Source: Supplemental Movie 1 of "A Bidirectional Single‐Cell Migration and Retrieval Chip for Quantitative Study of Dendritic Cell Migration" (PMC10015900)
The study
The authors build a microfluidic chip that holds single cells in a row, with narrow channels on both sides, and use it to film how mature human dendritic cells, grown from blood monocytes, behave with different chemoattractants and inhibitors.

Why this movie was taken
It is one of a set comparing chemoattractants. Cells are untreated with inhibitors and stained with CellTracker Red (red, whole cell), overlaid on transmitted light. The central horizontal channel (20 µm high) contains V-shaped single-cell traps. Migration channels (5 µm wide, 4 µm high, 160 µm long), coated like the rest of the chip with human collagen I, join it to two open reservoirs: 100 nM CCL19 at the top, medium only at the bottom. Recording starts just after the chemokine is added. 10× objective, one frame every 5 min for 12 h (printed clock, 0 to 720 min). No scale bar.

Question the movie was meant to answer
Do the cells leave the traps when CCL19 is on one side, and if so when, in which direction and how far?

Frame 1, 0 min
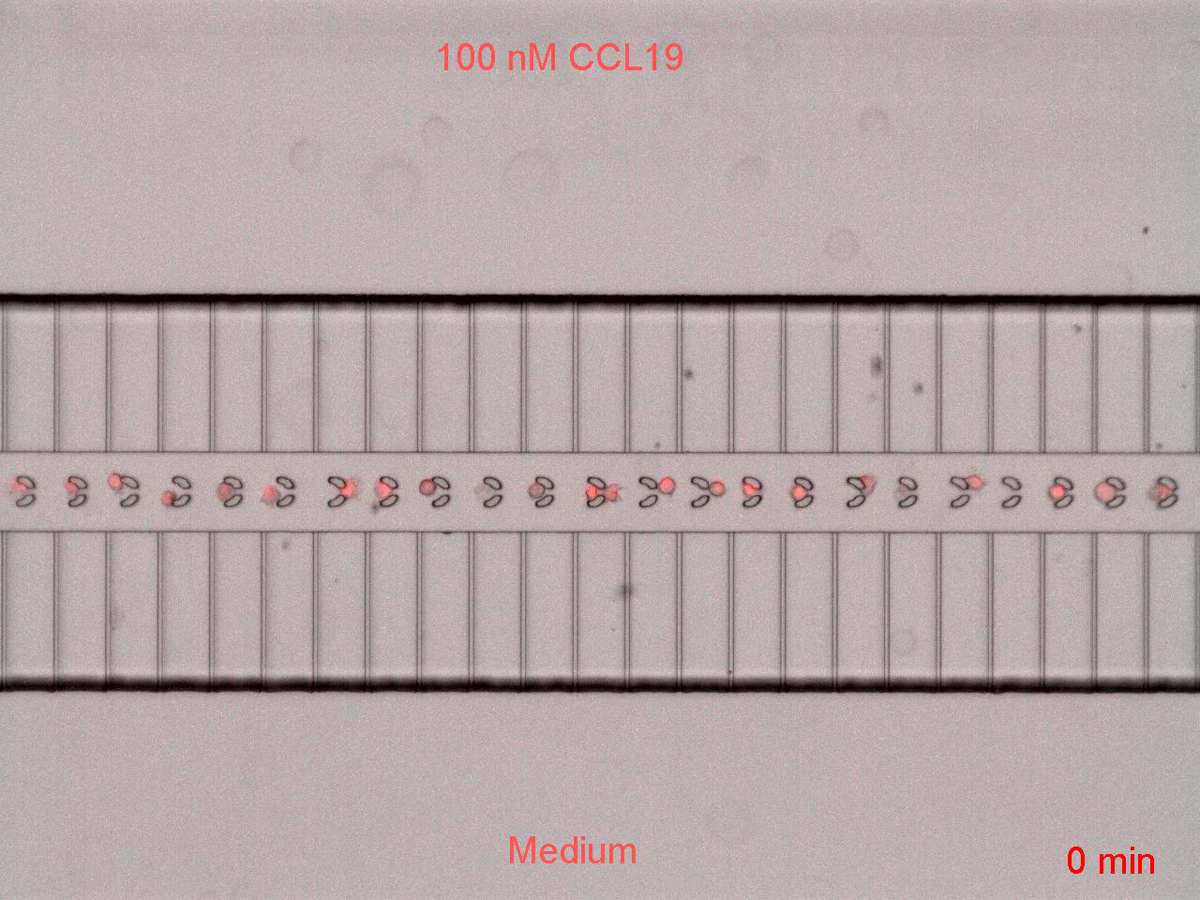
These are mature human dendritic cells, the migratory form that in the body carries antigen from tissue through lymphatics to lymph nodes. Maturation normally raises CCR7, the receptor for CCL19. Receptor signalling through Gi polarises actin assembly toward the chemokine, while myosin II contracts the rear and helps push the nucleus through tight gaps. CCL19 has just been added to one reservoir and should spread by diffusion through the narrow channels, giving each cell a choice between a chemokine side and a medium side. The collagen-coated channels, 5 by 4 µm, are narrower than the rounded cells, so entering one demands active deformation of both cell body and nucleus. The experiment asks whether cells sense the gradient, when they set off, which way they go and how far.

For now the population is unpolarised and has not migrated. CellTracker-labelled cells sit in or against the traps, and none is visible in a migration channel on either side. Most are compact and round, though a few have irregular edges, perhaps early ruffles or dendrites. Loading is imperfect: one trap has two cells in contact, and a few appear empty or hold only a faint cell. Dye brightness varies, probably reflecting uptake or focus rather than activation.

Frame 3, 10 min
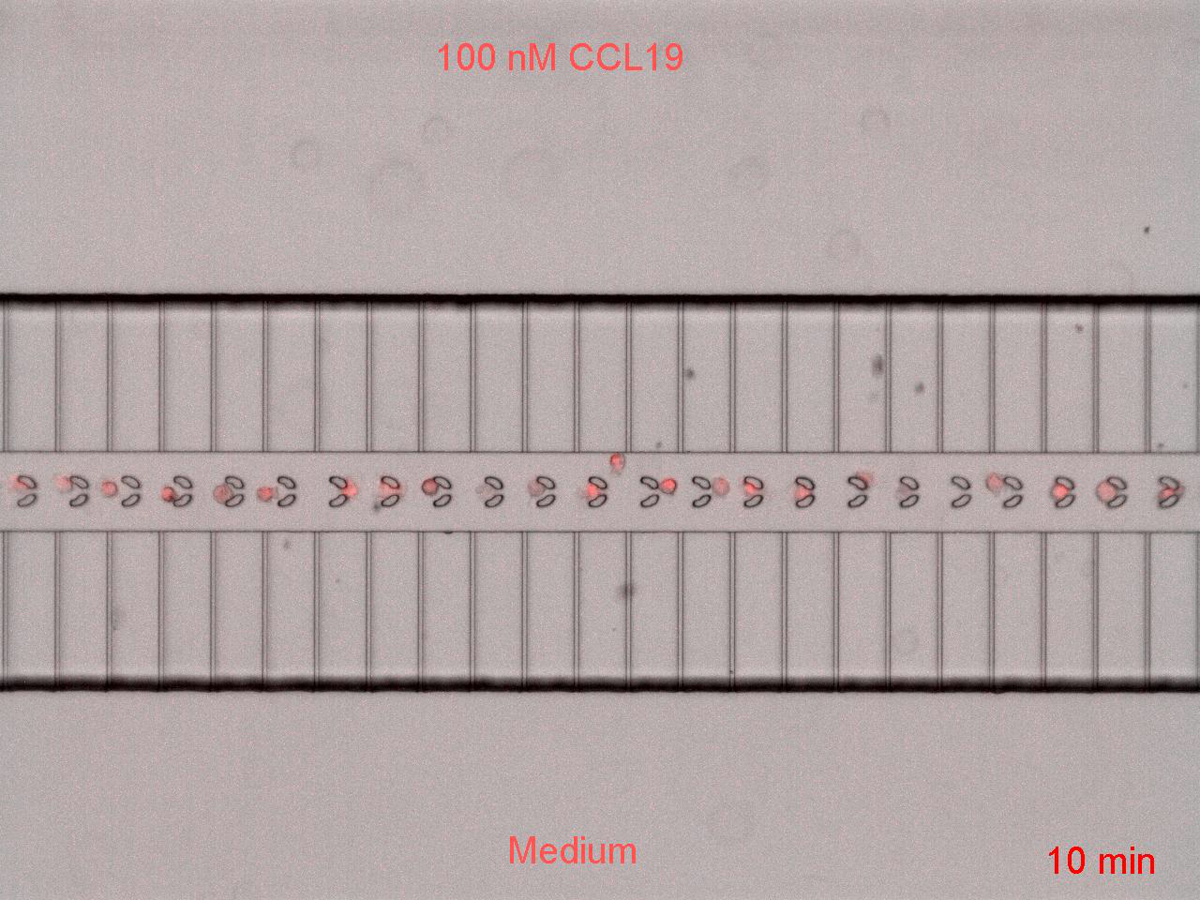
The first dendritic cells are now motile, which fits the start of polarised, actin-driven crawling, although the population has not yet committed to a direction. One of the two touching cells leaves its partner and crosses to the CCL19-side wall, close to a channel mouth. It covers roughly 30 µm in 10 min (scaled from the 160 µm channels), a plausible speed for an amoeboid dendritic cell, and keeps its heading in both 5 min steps.

Two others move along the row instead: one heads from its trap toward the neighbouring empty one, and another shifts toward an adjacent cell, then partly back. This looks like exploratory motility, though residual flow could contribute to movement along the row.

A small protein can diffuse 160 µm within minutes, but the narrow channels feed a much larger central channel, so the gradient there is probably still weak. One directed cell therefore does not establish chemotaxis. Most cells stay trapped, and none has entered a migration channel.

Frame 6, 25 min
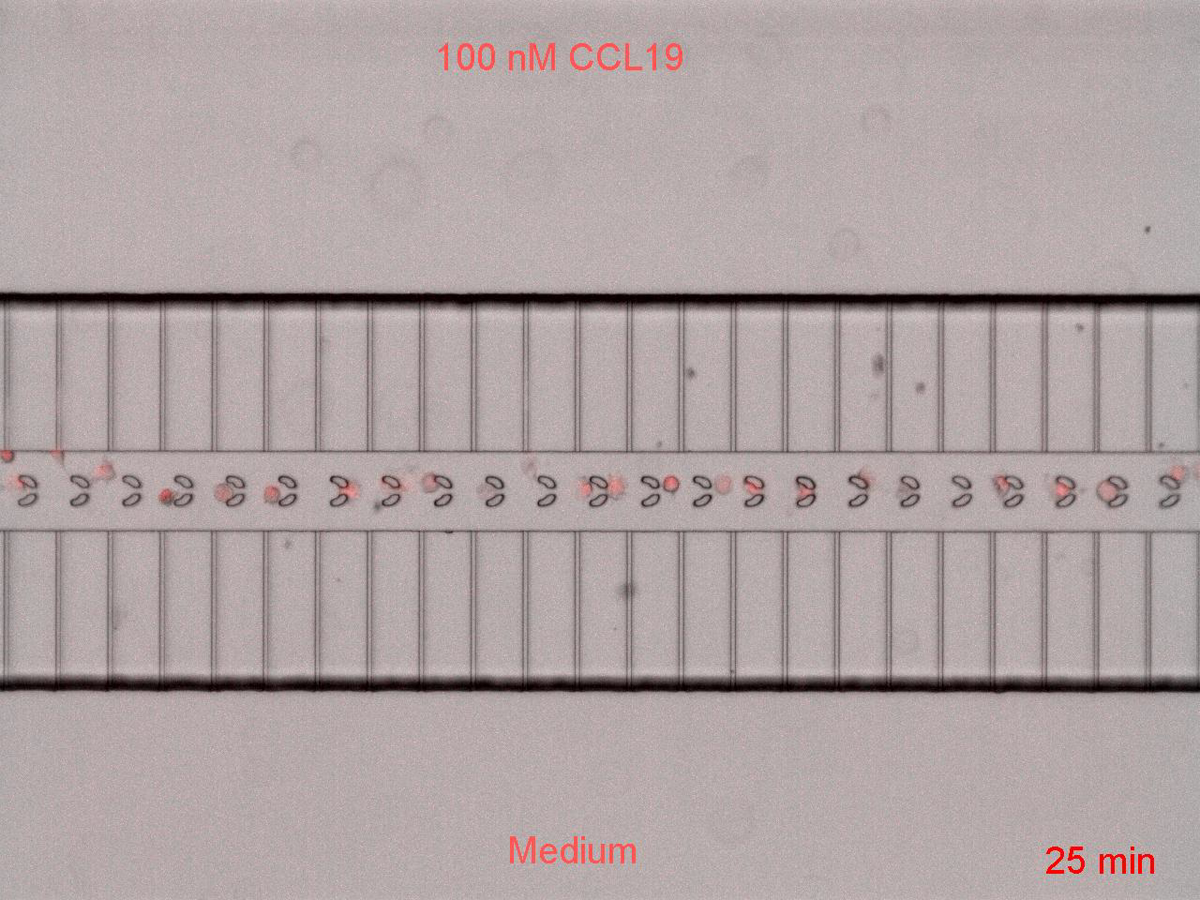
Several dendritic cells now shift toward the CCL19 side, and one begins squeezing into a channel. After leaving its trap, this cell reaches a CCL19-side mouth by 20 min, tapering into it. By 25 min, less of its body remains outside and faint signal extends into the channel. Probably an actin-rich front leads while the bulky nucleus has yet to pass. Another cell, apparently from outside the view, reaches the neighbouring CCL19-side mouth. A third approaches that wall with an irregular, spread edge, and a faint cell also leaves its trap in that direction.

The early mover does not persist: it turns back past its former partner to the medium side, then returns toward the row. Its first heading was therefore probably exploratory. No cell enters a medium-side channel, so the emerging bias fits CCR7-guided sensing of a developing gradient, but the numbers are small and most cells stay near their traps.

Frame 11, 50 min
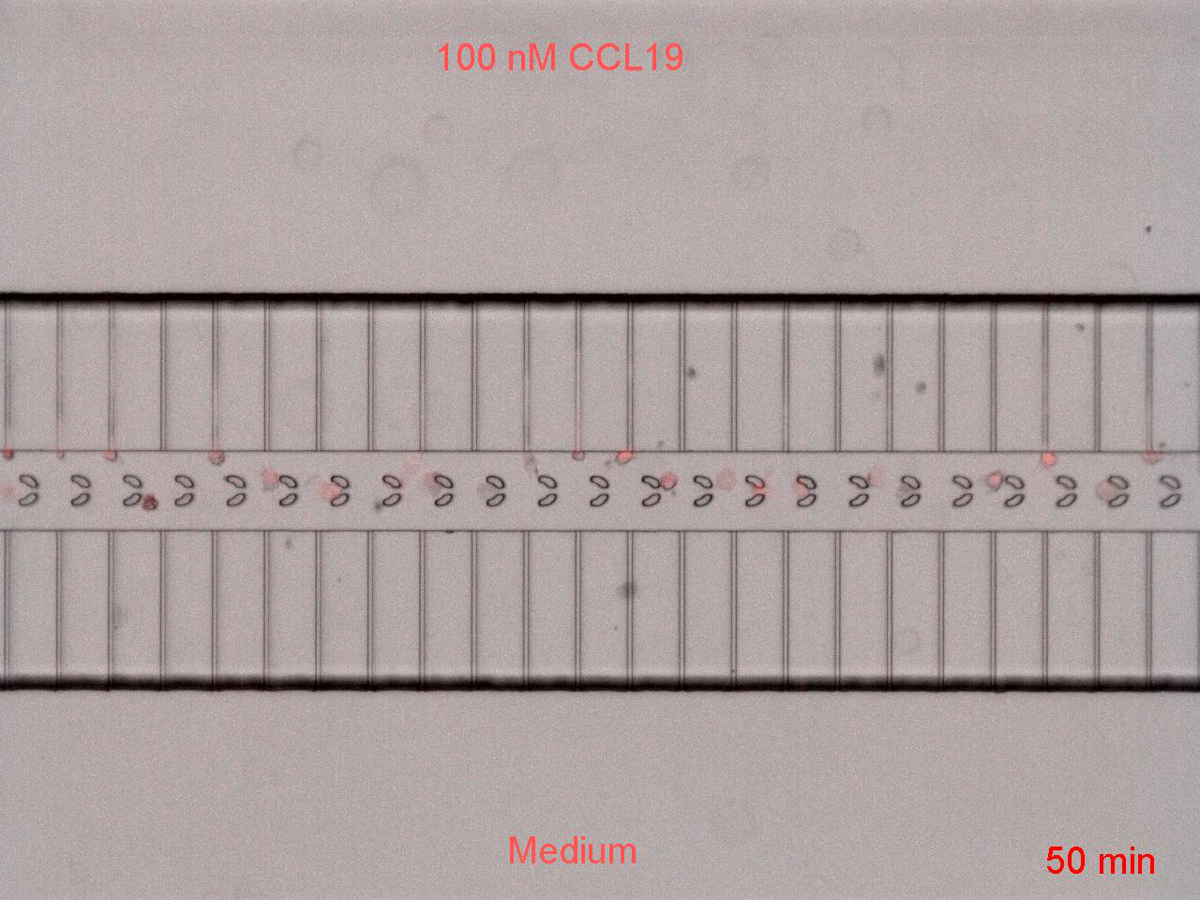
The dendritic cells now commit clearly to the CCL19 side: about eight sit at its channel mouths, up from two or three, and none has reached one on the medium side. This strengthens the case for CCR7-guided chemotaxis. One cell, still in its trap at 30 min, crosses to a mouth by 45 min, at about 2 to 3 µm/min. Two neighbours from mid-row follow, and a cell at the far end slides along the wall until it finds an opening.

Reaching the mouth is faster than getting through. The first arrivals still have rounded bodies outside after 25 min or more, while faint label extends into several occupied channels. Probably thin actin-rich fronts are probing ahead while the cell body and nucleus lag at the constriction.

Commitment is not uniform. One cell nears the CCL19-side wall and then retreats to its trap, and a dark, granular-looking cell drifts along the row and slightly toward the medium. Others stay trapped, perhaps less responsive.

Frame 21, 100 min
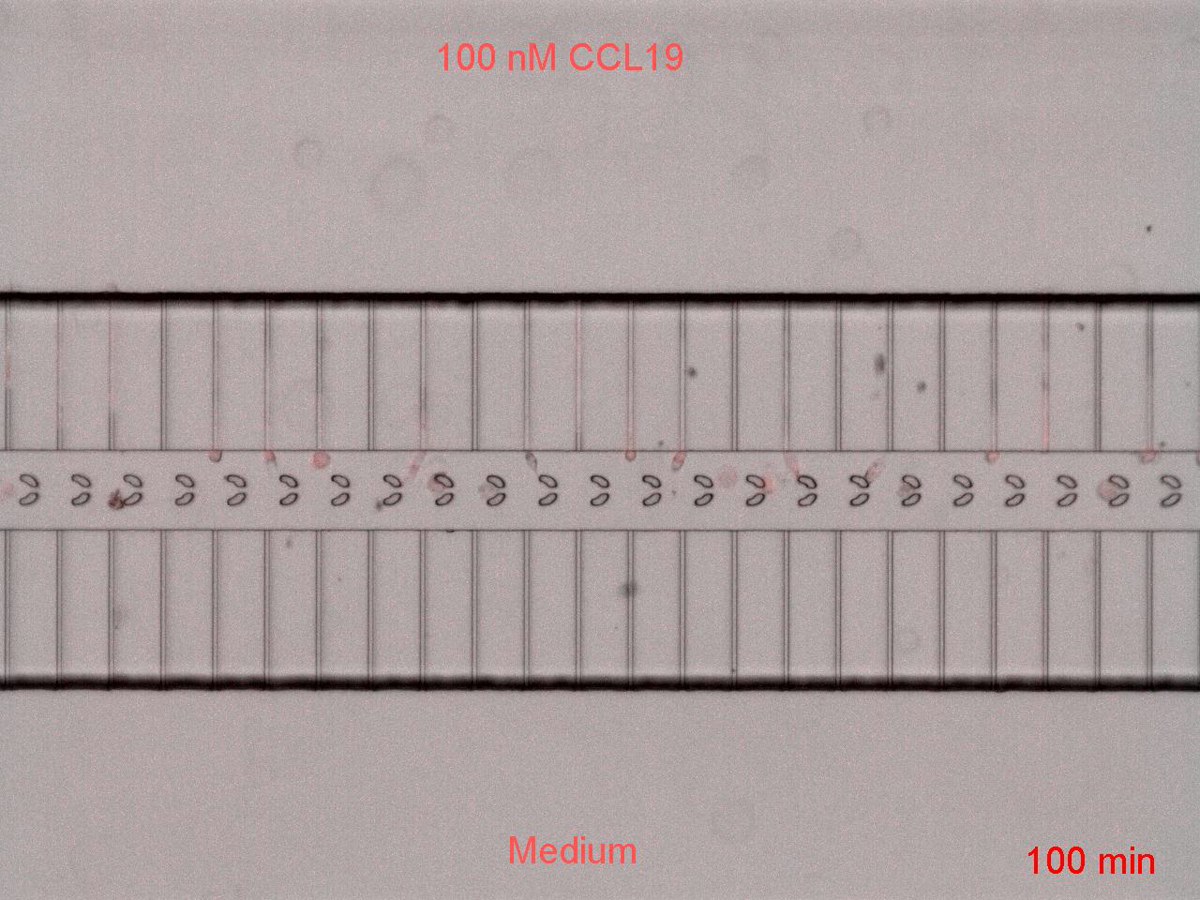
The dendritic cells now move whole bodies into the channels, all on the CCL19 side. Five mouths that held rounded bodies at 50 min are empty by 100 min. Three at one end of the row clear by about 75 to 85 min, and another far along the row between 90 and 100 min. Stretched label and changed wall contrast in these channels point to entry rather than retreat. In a few, an emptied stretch behind the cell puts the rear some 30 to 75 µm inside, probably pushed by myosin II contraction. Small protrusions at two reservoir openings suggest fronts have arrived while their rears lag. This is plausible, because a dendritic cell's volume could fill most of a channel.

Recruitment continues: several cells leave the traps for new mouths, and others elongate toward that wall. At least two early arrivals still keep rounded bodies outside, so entry time varies, perhaps with nuclear size or contractility. Some cells stay trapped, and none enters the medium side, strengthening the case for chemotaxis.

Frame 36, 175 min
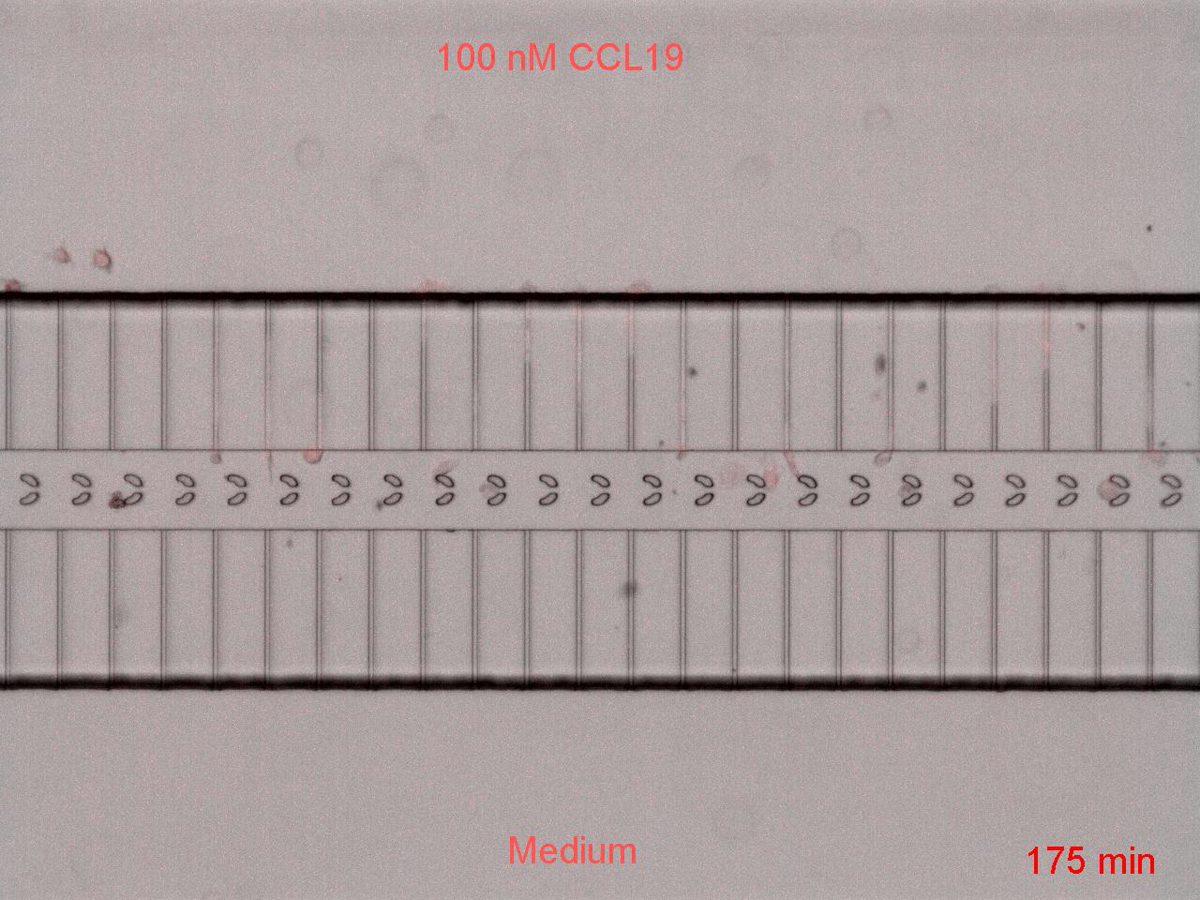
The first dendritic cells complete the crossing, so movement toward CCL19 now ends in full exit. Of the three that entered early at one end of the row, two draw their rears out by about 135 to 150 min and regain a compact form as confinement ends. The third already bulges outside then, but its rear clears the channel only at about 165 min. Two of them move away from the wall by 175 min, one covering about 30 µm in the last 15 min, while one stays near its opening. With CCL19 probably almost uniform out there, this movement need not be gradient-guided, and fluid drift could contribute.

A second wave follows: about six more openings carry faint, spreading fronts, with emptied channel behind several cells. Pace inside varies widely. One rear that enters near 135 min covers about 95 µm in 30 min, roughly 3 µm/min. Another cell, whose body went in before 80 min, still has its rear only about 50 µm inside, although its front has reached the reservoir.

Entry still varies too. One cell stays round at its mouth while its front probes roughly 100 µm into the channel; near 160 min that front withdraws and the body bulges back. Extending a front is therefore not its problem; probably the nucleus or body fails to follow. A few cells stay trapped, and none enters the medium side.

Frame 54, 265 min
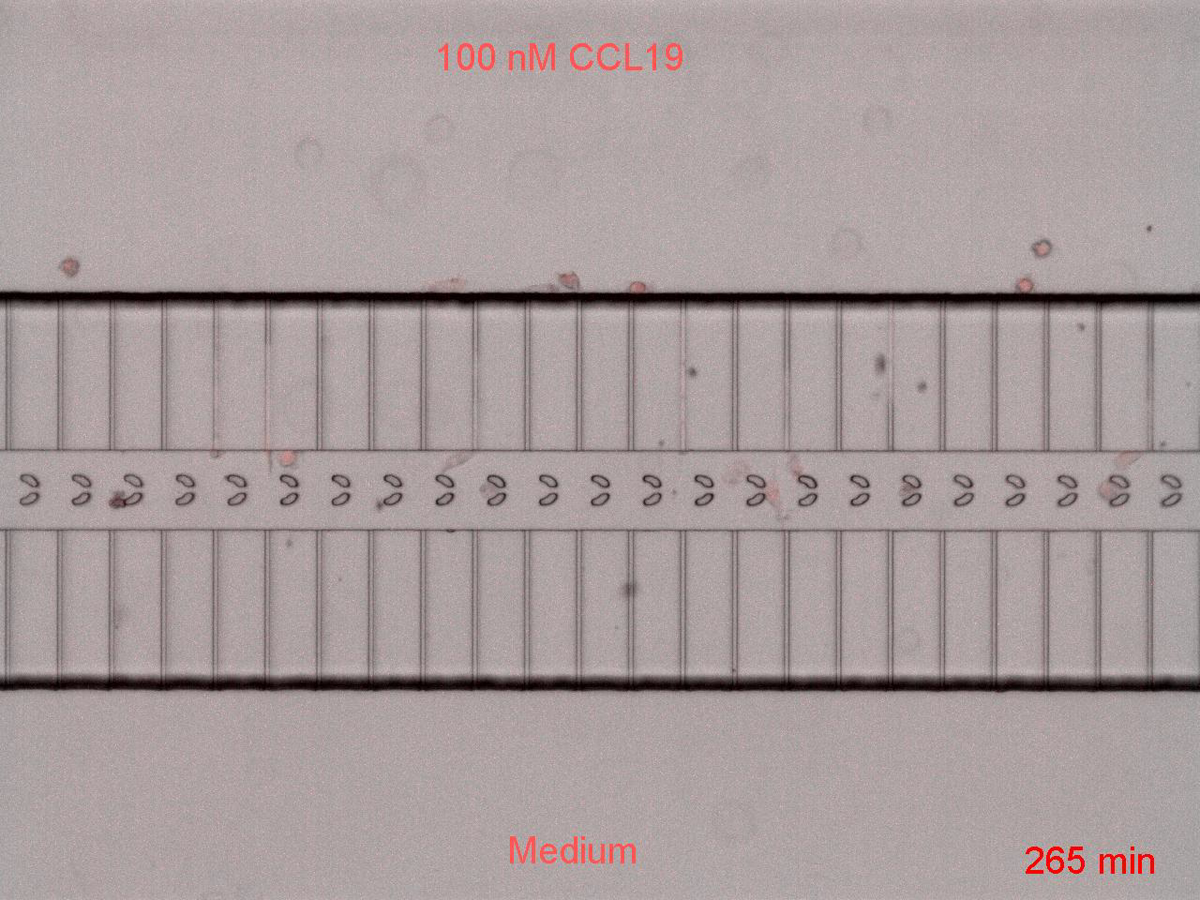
The second wave of dendritic cells completes its passage toward CCL19, while recruitment slows and some cells leave their mouths. Two cells at the far end of the row emerge as a spread mass by 220 min and are compact and separating by 235 to 250 min. Mid-row, four more rears clear their channels between about 185 and 240 min; two of these cells round up beside the wall and two stay thin and spread there. The slowest needed almost 3 h inside, the quickest about an hour.

Outside, one early exiter wanders along the wall and reverses, and the others leave the view. That fits random motility where the gradient is lost, though drift remains possible.

Two bodies slip from their mouths into channels, one by about 190 min and one by 250 min. The first then nearly stops, filling its channel from end to end. By contrast, the long-stalled round cell withdraws its probing front and slides about 25 µm sideways, and a cell at the far end backs off toward a trapped neighbour. Probably their nuclei have not yet passed, or guidance is too weak to hold the front. One mid-row cell stretches toward the medium-side wall by 265 min, but none enters that side.

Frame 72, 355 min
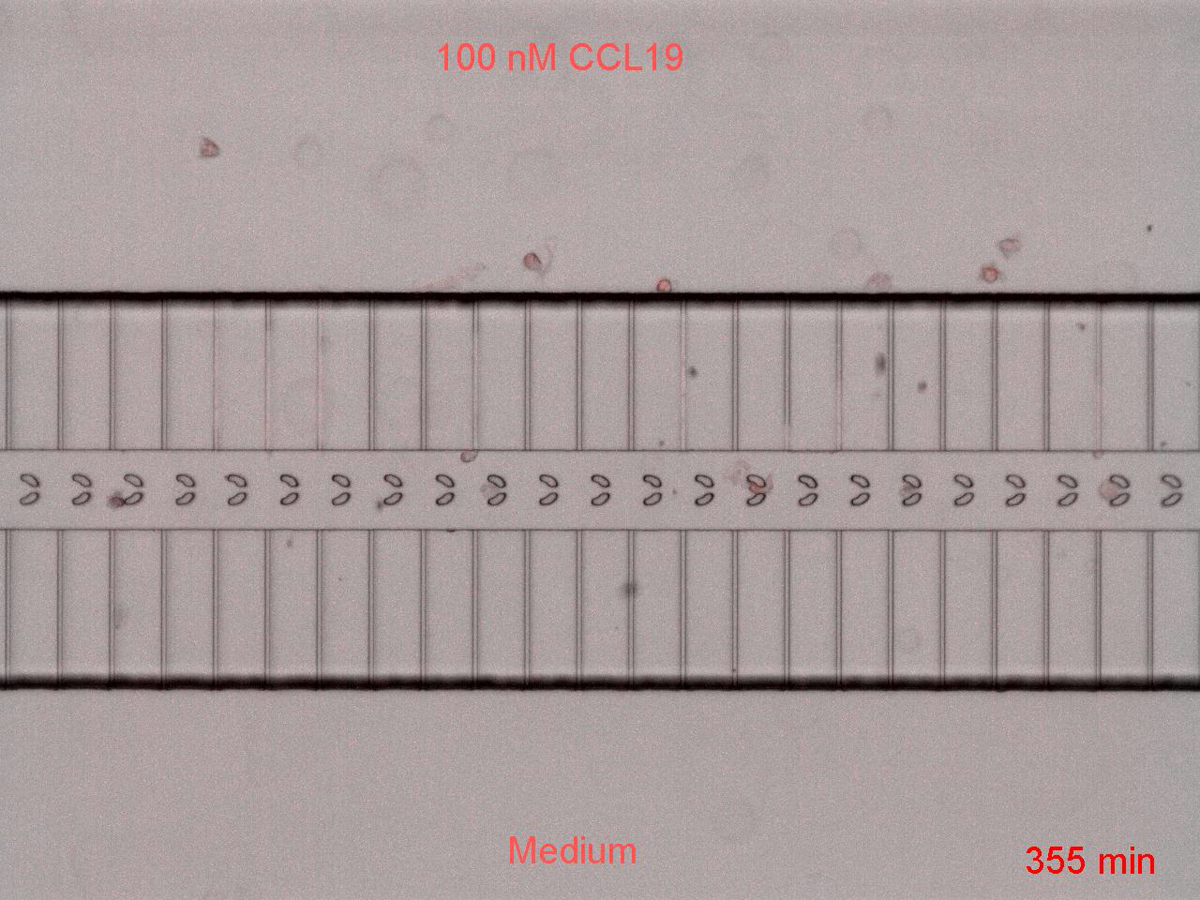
Some dendritic cells that had left a mouth now enter CCL19-side channels, so a failed attempt is not final, and enough guidance cue evidently remains. The round cell that slid sideways returns to its original mouth by about 285 to 295 min and is inside by 355 min. Two others change mouths. The far-end cell lets go of one, reaches the neighbouring mouth by 340 min and is almost fully inside by 355 min. A mid-row cell long stretched at one mouth releases it near 285 min, creeps along the wall and sends its front into the next channel from about 290 min, its body still flattened outside at 350 min. This suggests repeated probing until the front stabilises and the rear can push the body through.

A neighbour takes up the vacated mouth, extends a front more than 100 µm into the channel through about 325 min, then withdraws it and retracts to its trap, its earlier medium-side extension gone. Two slow cells nearer the early-entry end draw in the last of their bodies, by about 280 and 350 min.

Another cell emerges as a spread mass by about 310 min. Early exiters reverse and wander; one travels roughly 140 µm into the reservoir in 30 min, suggesting high motility without clear guidance, though drift may add. None enters the medium side.

